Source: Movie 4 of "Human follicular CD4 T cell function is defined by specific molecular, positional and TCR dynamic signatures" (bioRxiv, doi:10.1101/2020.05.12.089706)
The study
The authors compare CD4 T cell subsets from human tonsils, from naïve-enriched to follicular helper cells, including how they form an immunological synapse, the organised contact with an antigen-presenting surface.

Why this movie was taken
It is one of three live TIRF recordings (Movies 4-6) of sorted tonsillar CD4 T cells, PD-1lo, PD-1dim and PD-1hi. The legend does not match movies to subsets one by one; by listing order this is probably PD-1lo (naïve-enriched), but that is unsure. No drug treatment is mentioned. The cell meets a glass-supported lipid bilayer carrying anti-CD3 antibody (OKT3), CD80 and ICAM-1, at 37°C, with a 100X objective. Green: TCR, via dye-labelled anti-CD3. Red: ICAM-1, the integrin ligand on the bilayer. Panels, left to right: red, green, merge. The printed clock (h:min:s) runs from 0 to about 3 min 56 s over 50 frames, about 4.8 s apart if evenly spaced. Scale bar length not stated.

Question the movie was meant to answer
How are TCR and ICAM-1 distributed where the cell contacts the bilayer, and does this change over time?

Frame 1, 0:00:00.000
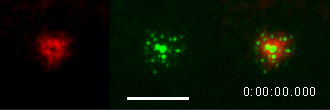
This CD4 T cell has already formed an early, partly sorted synapse, so clock zero is not first touch. The bilayer stands in for an antigen-presenting cell: mobile anti-CD3 engages the TCR, CD80 engages CD28, and ICAM-1 binds the integrin LFA-1. Because these ligands can diffuse, the cell's receptors gather them, and each signal reports where ligand has accumulated under the cell, only indirectly the receptor itself. In other T cells, TCR microclusters form at the spreading edge, signal there, and are carried inward by retrograde actin flow and then dynein, building a central TCR cluster (cSMAC) inside an LFA-1–ICAM-1 adhesion ring (pSMAC).

Here, two large, touching TCR clusters sit near the centre with a third close by, while many small microclusters are scattered out to the contact margin. ICAM-1 fills most of the contact as a patchy, irregular field, so LFA-1 is probably engaged widely, but it is excluded from a small hole that matches the largest TCR cluster. That suggests segregation has begun at the centre, with the outer microclusters not yet gathered in. The movie will test whether they converge and the hole widens into a ring, or whether the synapse stays dispersed or becomes motile.

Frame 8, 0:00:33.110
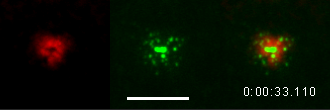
The T cell is consolidating its central TCR domain, and the LFA-1–ICAM-1 zone is reshaping around it. Within about 10 s the two touching central clusters join into a short bar, which then persists. They may have fused or may only be packed too closely to resolve. Over the same period the ICAM-1 hole stretches from a spot into a slit matching the bar, so exclusion follows TCR accumulation. Crowding by the dense TCR–anti-CD3 assembly, or local loss of the actin that supports LFA-1, could each explain this.

The third cluster remains just outside the bar, and many microclusters are still scattered to the margin, with small, faint ones now more numerous on one side. The cell is probably still making new microclusters there, so gathering is far from complete. ICAM-1 surrounds the slit as a broad, uneven collar with a notch, not yet a clean pSMAC ring. The contact stays in place, which argues against a motile synapse so far.

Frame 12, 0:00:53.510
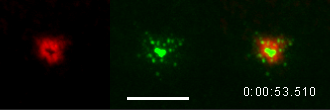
The T cell has gathered its third large TCR cluster into the centre, building a more compact, cSMAC-like domain. By about 38 s this cluster is nearly touching the bar; over the next 5 s a bridge joins them, and by 53 s they form one three-lobed mass. The near end of the bar swings toward a cluster that itself moves little, so this looks like mutual coalescence, perhaps through crosslinking or local actin tension, rather than simple delivery to a fixed centre.

One peripheral microcluster does move steadily inward, as retrograde actin flow or dynein would drive it, but many others barely shift, so collection is uneven.

ICAM-1 exclusion follows this merger with a short delay. At 43 s the new TCR bridge still lies over bright ICAM-1; by the next frame, about 5 s later, ICAM-1 there has roughly halved and the hole has the new shape. TCR accumulation therefore seems to come first and displacement of LFA-1–ICAM-1 second.

The LFA-1–ICAM-1 field draws in to a tighter though still irregular collar, its bright part losing about a fifth of its area. Some ten of about 25 TCR clusters now lie outside detectable ICAM-1, suggesting that integrin adhesion is contracting faster than the outermost TCR clusters are collected.

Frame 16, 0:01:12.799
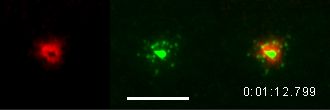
The T cell is compacting its central TCR domain into a more cSMAC-like body while drawing in many of the surrounding microclusters. Within about 10 s the three lobes of the central mass smooth into a wedge with a rounded main body and a tapering tail. This supports true coalescence over mere packing, though the resolution cannot prove it.

Microclusters along the side that was richest in them move steadily inward and now crowd close around the centre. A small cluster just beside the central mass comes into contact with it and is probably being absorbed. Outlying clusters on the opposite side advance less, and one nearer the centre barely moves, so collection is still uneven. Retrograde actin flow or dynein transport would fit this, as would general contraction of the contact.

The LFA-1–ICAM-1 field contracts unevenly: in about 20 s one margin pulls in by roughly a fifth of the field's width, while the opposite margin stays where it was. The cell is probably releasing adhesion on one side while remaining anchored on the other. The field thereby tightens into a more continuous collar, strongest beside the central mass. The ICAM-1 hole sits under the rounded TCR body, while the tapering tail still overlaps bright ICAM-1, so a pSMAC-like ring is emerging but lopsided and only partly sorted.

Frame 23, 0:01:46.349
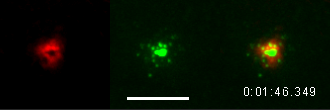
The T cell is now clearing microclusters from the side that had lagged, while still engaging new TCR at the far edge. Two clusters there move inward throughout, reaching the ICAM-1 field; continued centripetal transport fits better than a single contraction, since the central mass stays put. A faint cluster appears well beyond the ICAM-1 field by about 1:17, barely moves for 10 s, then brightens and heads inward. The cell therefore touches the bilayer beyond its detectable ICAM-1 accumulation, probably with a thin protrusion.

On the cluster-rich side, many small microclusters give way to fewer, brighter ones packed against the centre, so they probably merge en route. One beside the central mass is absorbed, and the wedge becomes a blunter body.

ICAM-1 keeps its central hole, and a smaller gap opens beside a satellite microcluster, suggesting that local TCR clusters can also exclude LFA-1–ICAM-1. Other microclusters still overlap bright ICAM-1, so sorting remains incomplete and the collar lopsided.

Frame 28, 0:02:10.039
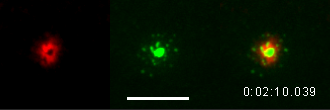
The T cell is now rounding up its central TCR domain as the nearest microclusters merge into it. One cluster beside the mass touches it by about 1:55 and is absorbed by 2:01. Neighbouring clusters on the same side join into short streaks, one linked to the mass. These streaks point inward, as expected if retrograde actin or dynein pulls clusters along, though closely spaced clusters could look the same. By 2:10 the tapered side has shortened, leaving a compact, cSMAC-like oval.

ICAM-1 does not keep pace. Its hole becomes rounder but shrinks to about half its area while the TCR domain grows, so it now underlies less than half of that domain. The brightest LFA-1–ICAM-1 engagement hugs the TCR and overlaps its newly merged side. As after the earlier central merger, exclusion probably lags behind the arrival of TCR. The collar is more even, although its outer border stays ragged.

The cell also keeps engaging TCR beyond this collar. A cluster appears on one flank, brightens and edges inward. At the far edge, one cluster gives way to two, by splitting or replacement. One stays put while the other slides sideways, so the inward transport noted earlier does not capture every outlying cluster.

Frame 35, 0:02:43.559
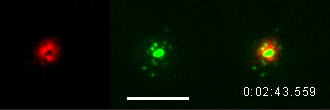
The T cell is adding more TCR to one end of its central domain, so the rounding seen earlier was temporary. The inward-pointing streak linked to the mass draws up into a knob by about 2:20. Part of its signal seems to join the domain as a lobe that is then smoothed into an elongated oval, but the knob stays joined only until about 2:34 and stands apart as a separate cluster by 2:44. Transport and coalescence are therefore not all-or-nothing: a cluster can touch the centre and part from it. Another streak shortens into a bright spot but comes no closer to the centre.

Clusters on opposite flanks move inward steadily, thinning out the periphery, as continuing actin- or dynein-driven transport would produce. At the far edge, a pair brightens, probably by recruiting more TCR, and drifts only slowly inward. On the opposite edge, one cluster seems to drift outward before sliding sideways, though replacement is possible. In other primary T cells on bilayers, about 40% of motile TCR microclusters move outward, guided by actin waves (PMC12936205); a local protrusion could also carry this one.

The ICAM-1 hole stretches again into a slit aligned with the TCR oval, and the LFA-1–ICAM-1 collar tightens modestly but stays uneven.

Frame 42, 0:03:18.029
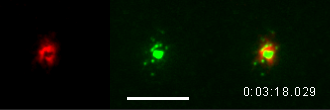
The T cell keeps feeding its synapse from the periphery, but microclusters now gather beside the central TCR domain more than they enter it. By about 3:03 that domain rounds from a tilted oval to a compact cSMAC-like body, with no obvious new merger, so it is probably relaxing after the earlier lobe was absorbed. On the cluster-rich side, satellites close up into a short arc that curves around the centre instead of pointing at it. They may be stalling where inward transport meets dense LFA-1–ICAM-1 adhesion, since the arc overlaps bright ICAM-1.

Opposite them, two faint clusters give way by 3:12 to one brighter spot nearer the centre, consistent with coalescence en route. Of the far-edge pair, one moves toward the collar while the other stays put and dims, so transport remains selective.

The ICAM-1 hole first deepens and widens under the rounding TCR domain, giving clear exclusion at about 3:03 when no merger is under way. By 3:18 it has narrowed to a shallower, bent slit as ICAM-1 presses in from both sides, although the TCR domain stays compact. The hole's shape is therefore not set by central TCR alone. The LFA-1–ICAM-1 field narrows and frays lengthwise, and its collar stays brightest on the arc side, so the pSMAC-like ring remains incomplete.

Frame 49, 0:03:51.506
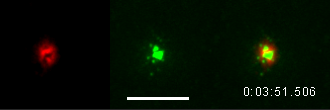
The T cell is collapsing its arc of stalled TCR microclusters into one large cluster that is already tied to the central domain at one end. From 3:18 to 3:27 the arc's members blur into a continuous curved band, whose near end runs onto the edge of the cSMAC-like body by about 3:23–3:32. By 3:32 most of its signal is in a bright spot with a tail, which then compacts beside the centre. The tail remains as a link on that side, while a clear cleft persists on the other, so coalescence has probably begun but goes no further here. Close, very bright clusters could also blur into an apparent link.

A bright strip of LFA-1–ICAM-1 lies along the cleft and spreads over the near edge of the central domain. Dense adhesion may resist final entry, though slow cytoskeletal transport could also explain the delay.

One flank cluster slides in to the central domain and is probably absorbed, as that domain grows a corner there. Another moves in beside a satellite that stays put, and the far-edge cluster barely moves, so collection remains selective.

The LFA-1–ICAM-1 field becomes a smoother oval of similar size, but its hole is a bent slit under less than half of the central TCR. After nearly four minutes, the cell has concentrated TCR centrally without completing a clean pSMAC ring. The TCR centre has shifted only about a fifth of the original contact width, toward the margins that held.

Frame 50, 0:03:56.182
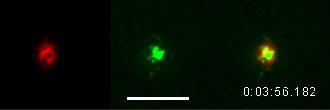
The T cell is now drawing its large satellite TCR cluster further into the central cSMAC-like domain. The link already present on one side strengthens in under 5 s until it is as bright as the clusters themselves, while a cleft remains on the other, so this is probably advancing coalescence rather than full absorption, and saturated signal could hide a remaining gap. LFA-1–ICAM-1 stays bright across the bridge, so dense adhesion slows entry at most. If the clusters are fusing, ICAM-1 exclusion again lags behind TCR arrival.

One microcluster beyond the satellite edges inward without losing brightness, while the nearest satellite on another flank and the far-edge cluster barely move, so collection stays selective to the end.

The ICAM-1 hole becomes smaller and more compact, and its collar looks more continuous though still uneven. Over the movie, this cell gathers TCR centrally by repeated mergers, while ICAM-1 exclusion waxes and wanes beneath it. It ends with an incomplete bull's-eye synapse still being fed from outside.

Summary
The T cell gathers bilayer-bound anti-CD3 through its TCR and ICAM-1 through LFA-1, so each signal reports ligand captured beneath the cell. At clock zero, it already has large central TCR clusters, scattered microclusters and a small ICAM-1 hole. By 0:53, the three largest clusters have joined into one lobed mass. Through 2:10, the cell draws in and merges many microclusters, while a few new ones appear beyond the detectable ICAM-1 field; the central domain becomes a compact, cSMAC-like oval. By 3:18, satellites have stalled in an arc beside it. The arc then condenses into one large cluster, linked to the centre at one end by about 3:32 and more firmly at 3:56. Meanwhile the bright LFA-1–ICAM-1 field halves in area, mostly by retracting from two adjoining margins while the opposite margins hold, and the TCR centre shifts about a fifth of the original contact width toward the held side. ICAM-1 exclusion waxes and wanes, weakening around mergers. The stepwise inward movement fits retrograde actin flow and then dynein transport, known from other T cells (PMC4923147), but neither was imaged here. The synapse remains an incomplete bull's-eye.

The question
The movie answers this clearly for one cell, but only partly for synapse formation in general. TCR is concentrated centrally, with microclusters around it; ICAM-1 surrounds and partly excludes that centre. The distribution does change: frames 0:00 and 0:53 show central coalescence and a reshaped hole, 2:10 a compact TCR domain within an ICAM-1 collar, and 3:18 and 3:56 a sparser periphery (about 25 detectable TCR clusters fall to 14) and a smaller ICAM-1 field. Total ICAM-1 signal falls to about 45% in this recording and in both companion ones, so much of that loss is probably bleaching. Concentration of ICAM-1 near the centre is better supported, because its peak brightness holds. The halving of the TCR footprint is larger than in either companion, and neither companion forms a single TCR centre. First contact is missing, a mature cSMAC takes about 10 min in other T cells (PMC4923147), and one cell of uncertain subset cannot support a subset comparison.

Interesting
First, the ICAM-1 hole stays under the central TCR but does not match it steadily. It nearly matches the TCR bar at 0:24–0:33, lags the merger at 0:43 by about 5 s, underlies less than half the domain at 2:10, recovers by 3:03, and shrinks again as the satellite joins. TCR crowding may exclude LFA-1–ICAM-1 only after a delay. The early lag is clear; the later ones are less so, since TCR is saturated and the hole also narrows at 3:18 without a merger. Faster two-colour TIRF with labelled LFA-1 and F-actin could test it.

Second, satellites stall beside the centre as an arc, then condense before joining it. Dense adhesion or slow cytoskeletal transport may limit entry. The stalling is clear, its cause uncertain. Varying ICAM-1 density, or acutely inhibiting myosin II or dynein, could separate these explanations.

Third, from the first frame, about a quarter or more of TCR clusters lie beyond detectable ICAM-1, and some linger or drift outward. Thin protrusions may sample ligand with little LFA-1 engagement, although low ICAM-1 signal could be missed, and outward-moving actin waves carry some microclusters in other primary T cells (PMC12936205). I am fairly confident of the position, much less of the cause. Membrane and F-actin labels would test this, and a phospho-ZAP-70 stain would show whether these clusters signal.

